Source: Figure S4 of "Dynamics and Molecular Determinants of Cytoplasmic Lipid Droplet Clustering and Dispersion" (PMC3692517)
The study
The authors use human HEK293 cell lines stably expressing perilipin-family proteins, which coat lipid droplets. They study what governs where droplets sit in the cell and how this responds to hormone-like stimulation, using fixed-cell staining, drugs, siRNA and live imaging.

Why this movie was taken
It is the live-imaging companion to a tiled figure in the paper. The cells express perilipin-1 tagged with GFP (green), which marks the surface of lipid droplets; nuclei, cell outline and cytoskeleton are not labelled. Cells were exposed to 10 µg/ml isoproterenol, a β-adrenergic agonist that activates adenylate cyclase, and kept at 37°C and 5% CO2. Images are projections of z-series. Single panel, 15 frames. The matching figure tiles are 4 min apart; the movie's own frame interval is not stated, but is probably the same. No clock or scale bar is visible in the first and last frames. The untreated control cell in the figure does not appear to be included.

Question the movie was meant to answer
Does the arrangement of perilipin-1-coated lipid droplets change over time after isoproterenol, and if so, how?

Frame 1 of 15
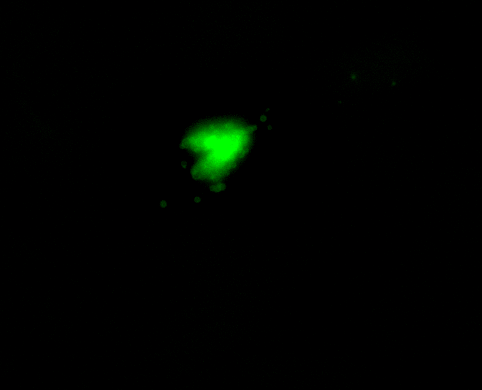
Perilipin-1 holds most of this HEK293 cell's lipid droplets in one compact cluster, while a few droplets lie apart from it. Each droplet is a core of neutral lipid, mainly triacylglycerol and sterol ester, under a phospholipid monolayer that carries perilipin-1-GFP. The few isolated droplets are round, some with a faint rim, as expected for a surface coat, and two or three sit together just outside the cluster. Within the mass, projection and signal saturation merge the droplets, so neither their number nor actual contact can be judged. The notch in one side may be where the unlabelled nucleus sits, but that is a guess.

In adipocytes, unphosphorylated perilipin-1 shields stored lipid and binds the lipase co-activator CGI-58. Isoproterenol acts through β-adrenergic receptors, Gs and adenylate cyclase to raise cAMP; PKA then phosphorylates perilipin-1 and CGI-58 itself, so that CGI-58 leaves the droplet coat and can activate ATGL (PMC4274058). Dispersal of clustered droplets is tied to a different, rapidly phosphorylated perilipin-1 site from the one that maximizes ATGL-dependent lipolysis (PMC3566132), so droplets could separate without much lipid breakdown. Phosphorylation probably weakens droplet-droplet attachment and allows transport along microtubules.

The experiment asks whether isoproterenol loosens this cluster. Little dispersal is evident yet. With no pre-drug frame here, the outlying droplets could be early escapees, but a companion cell filmed through drug addition already had several scattered droplets beforehand, so a resting population is likely.

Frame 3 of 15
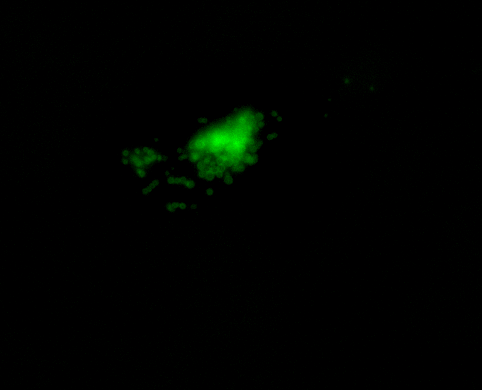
The cell is now dispersing its droplet cluster. The mass has frayed along its lower edge into individual perilipin-1-ringed droplets, and many more lie free in the cytoplasm. A separate group, absent at the start, appeared about a cluster's width away within one interval and then gained droplets, reaching roughly 8% of the cell's perilipin-1 signal. Its droplets may have left the cluster, but entry from outside the imaged depth or from a neighbouring cell cannot be excluded.

Rapid PKA phosphorylation of perilipin-1 could weaken droplet-droplet attachment on this time scale, although in other cells dispersal is reported to take several hours (PMC3566132). In a companion cell, the main cluster stayed in one piece for the 8 minutes filmed around drug addition and only a few droplets came off its edge, so cells or conditions evidently differ. Several freed droplets line up in short rows of three or four, suggesting microtubule tracks or droplets still tethered together; the cytoskeleton is unlabelled. Free droplets are about the same size as before, so release explains their number better than breakdown or new synthesis. The core dims while the cell's total perilipin-1 signal falls only a few per cent, so reduced overlap in projection is the likely reason, although saturation at the start hides some signal.

The notch has filled in, which weakens my guess that it marked the nucleus.

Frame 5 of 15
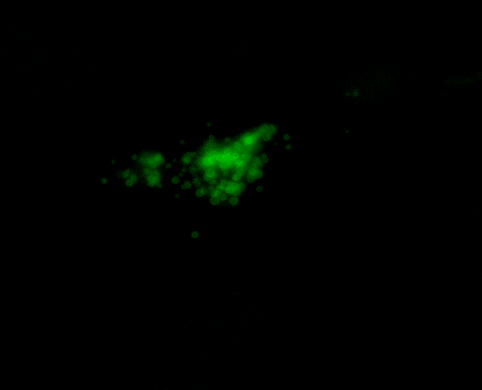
The droplet cluster keeps losing droplets to the satellite group, while droplets on both sides pack and loosen in turn. The satellite's share of the cell's perilipin-1 signal rises from about 8% to 13%. The cluster's lower part first drew into a compact lobe, then opened into small clumps and single perilipin-1-coated droplets with dark gaps between them. The opposite end has drawn out into a narrow arm, perhaps droplets following a microtubule bundle or a thin cell extension.

The short rows broke up within one interval, some apparently giving way to a small clump, so they were transient alignments rather than stable chains. The satellite group condensed, then split into smaller clumps. Droplets therefore probably still adhere, but in attachments that form and break within minutes, as partial PKA phosphorylation of perilipin-1 might allow. Opposing motors could also shuffle them back and forth; individual paths cannot be followed at this interval.

The core dimmed by about a fifth while the satellite gained signal, and the cell's total fell by less than a tenth, so bleaching alone cannot explain the change; droplet redistribution fits better. Droplets show no clear shrinkage, so lipolysis is not evident.

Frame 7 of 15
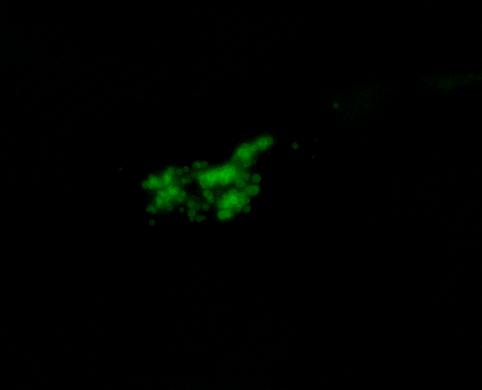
The main cluster is now breaking into separate clumps and feeding the satellite group, which roughly doubles its share of the cell's perilipin-1 signal, from about 13% to about a quarter. The overall spread across the cell has stopped increasing. The cluster first split into an upper bar, two lower clumps and a strand of perilipin-1-coated droplets reaching toward the satellite. By the next frame the strand had given way to single droplets and short groups, the lower clumps had drawn together, and the arm had narrowed into two knots.

Meanwhile the satellite broadened and its outer edge moved inward, so droplets now nearly bridge the gap around a small dark space. It gains signal while the main mass loses it, which favours transfer within one shared cytoplasm over a neighbouring cell, although droplets entering from another depth are not excluded. Some outlying droplets were lost from view, by moving inward or leaving the imaged depth.

Partial loss of perilipin-1-dependent attachment, with motors pulling both ways, would explain clumps that split and re-form; general cell movement may also contribute. Droplets remain similar in size, so lipid breakdown is still not evident.

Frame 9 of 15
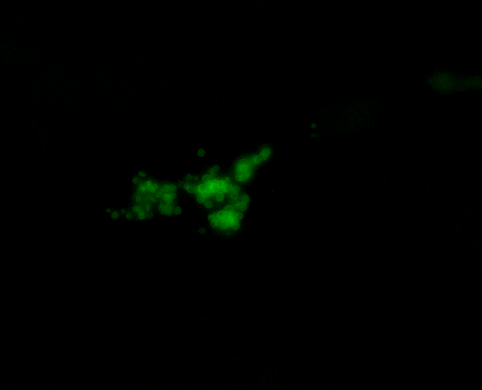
The cell keeps its droplets cycling between packing and release, and the satellite group shows this most clearly. As the droplets bridging it to the main mass cleared, the satellite first condensed into a compact bar, then opened within one interval into resolvable perilipin-1-coated droplets. A short row now extends beyond its former outer edge, so outward spread has resumed on that side. The satellite's peak dims by about a third as it opens while its total signal stays the same, so the droplets are spreading out of overlap rather than being lost. It keeps about a quarter of the cell's perilipin-1 signal even with the bridge gone, so most transferred droplets have stayed there.

In the main mass, the arm's base has pulled away as a distinct clump, and the lower droplets have repacked tightly, joined to the upper clump mainly along one side. Such uneven behaviour suggests local competition between adhesion and motor-driven transport, probably with only partial PKA-driven release, although cell-shape change could also contribute. Most resolved droplets remain similar in size, giving no clear sign of lipolysis.

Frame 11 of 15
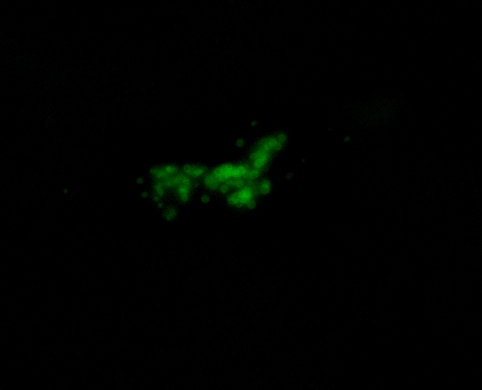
The cell's large droplet groups are still re-sorting, but its droplets as a whole are no farther apart than before. Release is now balanced by regrouping, so dispersal has reached a plateau. The link between the main mass's upper and lower clumps gave way first, leaving a pair of perilipin-1-coated droplets at its side; the lower clump packed tightly, then loosened. The arm opened into resolvable droplets and rejoined the upper clump. The satellite broke into strands and small clumps, yet holds about three tenths of the signal. Its short outward row vanished, so that spread was not sustained.

Most groups and the faint neighbouring signal shift in roughly the same direction in the last interval, so field drift or whole-cell movement explains much of that displacement. A tiny droplet far beyond the satellite lies farther out in successive frames, against that shift. If it is the same one, and belongs to this cell, this suggests active transport. Other faint, small ones appear beyond the opposite side, no farther out than droplets seen there earlier, and one lies close to the neighbouring cell. They could be small droplets released from the mass, newly formed ones, or arrivals from another depth; most resolved droplets have not visibly shrunk.

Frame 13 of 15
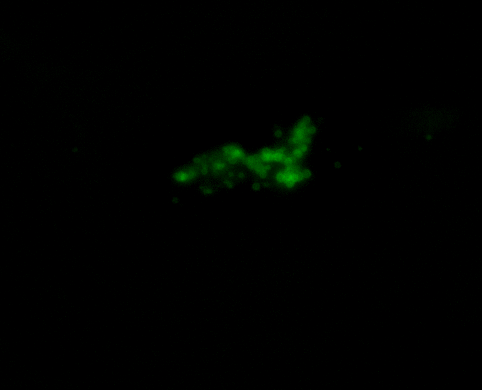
The cell's droplets are now strung out along one axis, although the main groups still pack and re-form. The satellite first drew together and joined the main mass, then opened within one interval into a long band. A compact perilipin-1-coated clump now sits at its far end, with dimmer droplets strung behind and below it. That end stayed almost in place while the main mass and the faint neighbouring signal shifted the other way by about three droplet diameters. If the shift is field drift, droplets moved outward, as motor-driven transport into a cell extension or cell elongation would do. If the cell itself moved, the end was left behind, perhaps in a trailing extension. Two single droplets already lay beyond the satellite, so the clump may have formed where they were. The bulk of the droplets is no more spread out than before.

On the opposite side, a small outlying droplet moves ahead of the shared shift in both intervals, though it nears the neighbouring signal and may belong to that cell.

The lower clump tightened and separated, then rejoined the upper one as the side pair disappeared, probably into it. The arm likewise loosened and regrouped, so adhesion evidently persists, consistent with only partial PKA-driven release. Free droplets of the usual size remain, so lipolysis is still not evident.

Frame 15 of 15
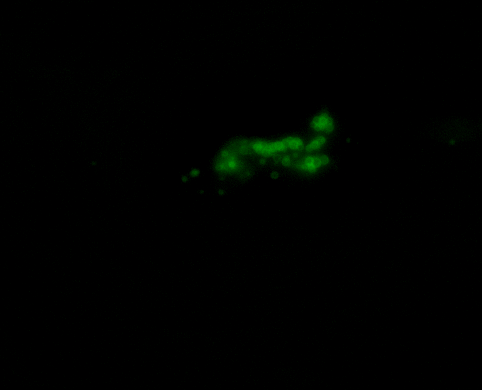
The cell ends the movie with its droplets divided among several groups rather than in the single cluster it started with, but dispersal is still incomplete. The long band was not sustained: its far-end clump broke into small groups and single droplets, while the rest of the satellite drew into a rounded mass. A gap then opened between that mass and the outlying droplets.

In the main mass, the arm gathered into a compact ball and separated, leaving a short rod of droplets behind. The upper droplets aligned into a continuous bar, and the lower clump loosened enough to show individual rings. Release and re-adhesion therefore continue together, probably through partial PKA-driven detachment plus motor transport.

The droplet near the neighbouring signal now moves roughly with it, so it probably belongs to that cell and is poor evidence of dispersal. Perilipin-1 still coats droplets of similar size, giving no clear sign of lipolysis. Without an untreated cell here, the movie cannot by itself attribute the rearrangement to isoproterenol.

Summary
Perilipin-1 coats this HEK293 cell's lipid droplets and, from other work, can hold them together. In that model, isoproterenol raises cAMP, PKA phosphorylates perilipin-1, attachment weakens, and motors carry freed droplets along microtubules. Only the droplets are visible here. Assuming 4 min per frame, times from the start are approximate.

At 0 min, most droplets form one compact cluster. By 8 min (frame 3), the cluster frays into single droplets and a separate satellite group has appeared. From 16 to 24 min (frames 5–7), the main mass splits into clumps and an arm, and the satellite's share of the perilipin-1 signal grows from about 13% to a quarter. Overall spread nearly doubles by about 20 min (frame 6), then levels off. From 32 to 40 min (frames 9–11), both groups repeatedly pack and loosen while the satellite reaches about three tenths. Around 48 min (frame 13), the satellite opens into a long band, which then breaks up. By 56 min (frame 15), the cell holds a bar, a ball, a rounded mass and scattered single droplets. The cell thus turns one cluster into several changing groups, probably through incomplete detachment combined with transport. Similar droplet sizes give no clear sign of lipolysis.

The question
Yes, the arrangement changes: one compact cluster fragments into several groups and single droplets, mostly in the first 20 min, but dispersal is incomplete and partly reversible. Frames 1, 3 and 5 show the early loosening; frames 9, 11 and 13 show regrouping; frame 15 shows that clumps persist.

The movie answers the descriptive question clearly for this cell, but only partly answers whether isoproterenol is the cause. It has no pre-drug frames or untreated cell, and neither PKA activity nor microtubules are labelled. A companion movie through drug addition starts with scattered droplets already present and shows only a few more leaving one intact cluster by 8 min, so early response varies between cells or imaging conditions. Shared drift, cell-shape change and droplets entering or leaving the imaged depth could account for some movement, though drift alone cannot split one cluster into several.

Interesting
First, droplets regroup after release: the satellite and lower clump repeatedly condense and reopen. Adhesion may be reversible, perhaps through fluctuating perilipin-1 phosphorylation. Back-and-forth transport could contribute: a companion movie, about 30 min after isoproterenol, shows single droplets shifting both ways within seconds. I am confident of the regrouping, but not of its cause. Faster 3D imaging with a PKA reporter, and phosphosite-mutant perilipin-1, would test this.

Second, the satellite appears within one interval as a group, and the arm later gathers into a ball. Droplets may travel together, as tethered clusters or along shared microtubule bundles. My confidence is low to moderate, because paths are unresolved and droplets could enter from another depth. Labelled microtubules and membrane, nocodazole and dynein or kinesin knockdown would separate transport from cell-shape change.

Third, droplets rearrange without obvious shrinkage. Attachment may change before, or separately from, lipid breakdown: in other work, dispersal and ATGL-dependent lipolysis are linked to different perilipin-1 sites (PMC3566132), and ATGL or CGI-58 could be limiting here. My confidence is low, since small volume losses would escape detection, and the cell's total perilipin-1 signal falls steadily by roughly 45%, through bleaching, exit from the imaged depth or loss of coat. Neutral-lipid volume and glycerol release, with and without ATGL inhibition, would test it.

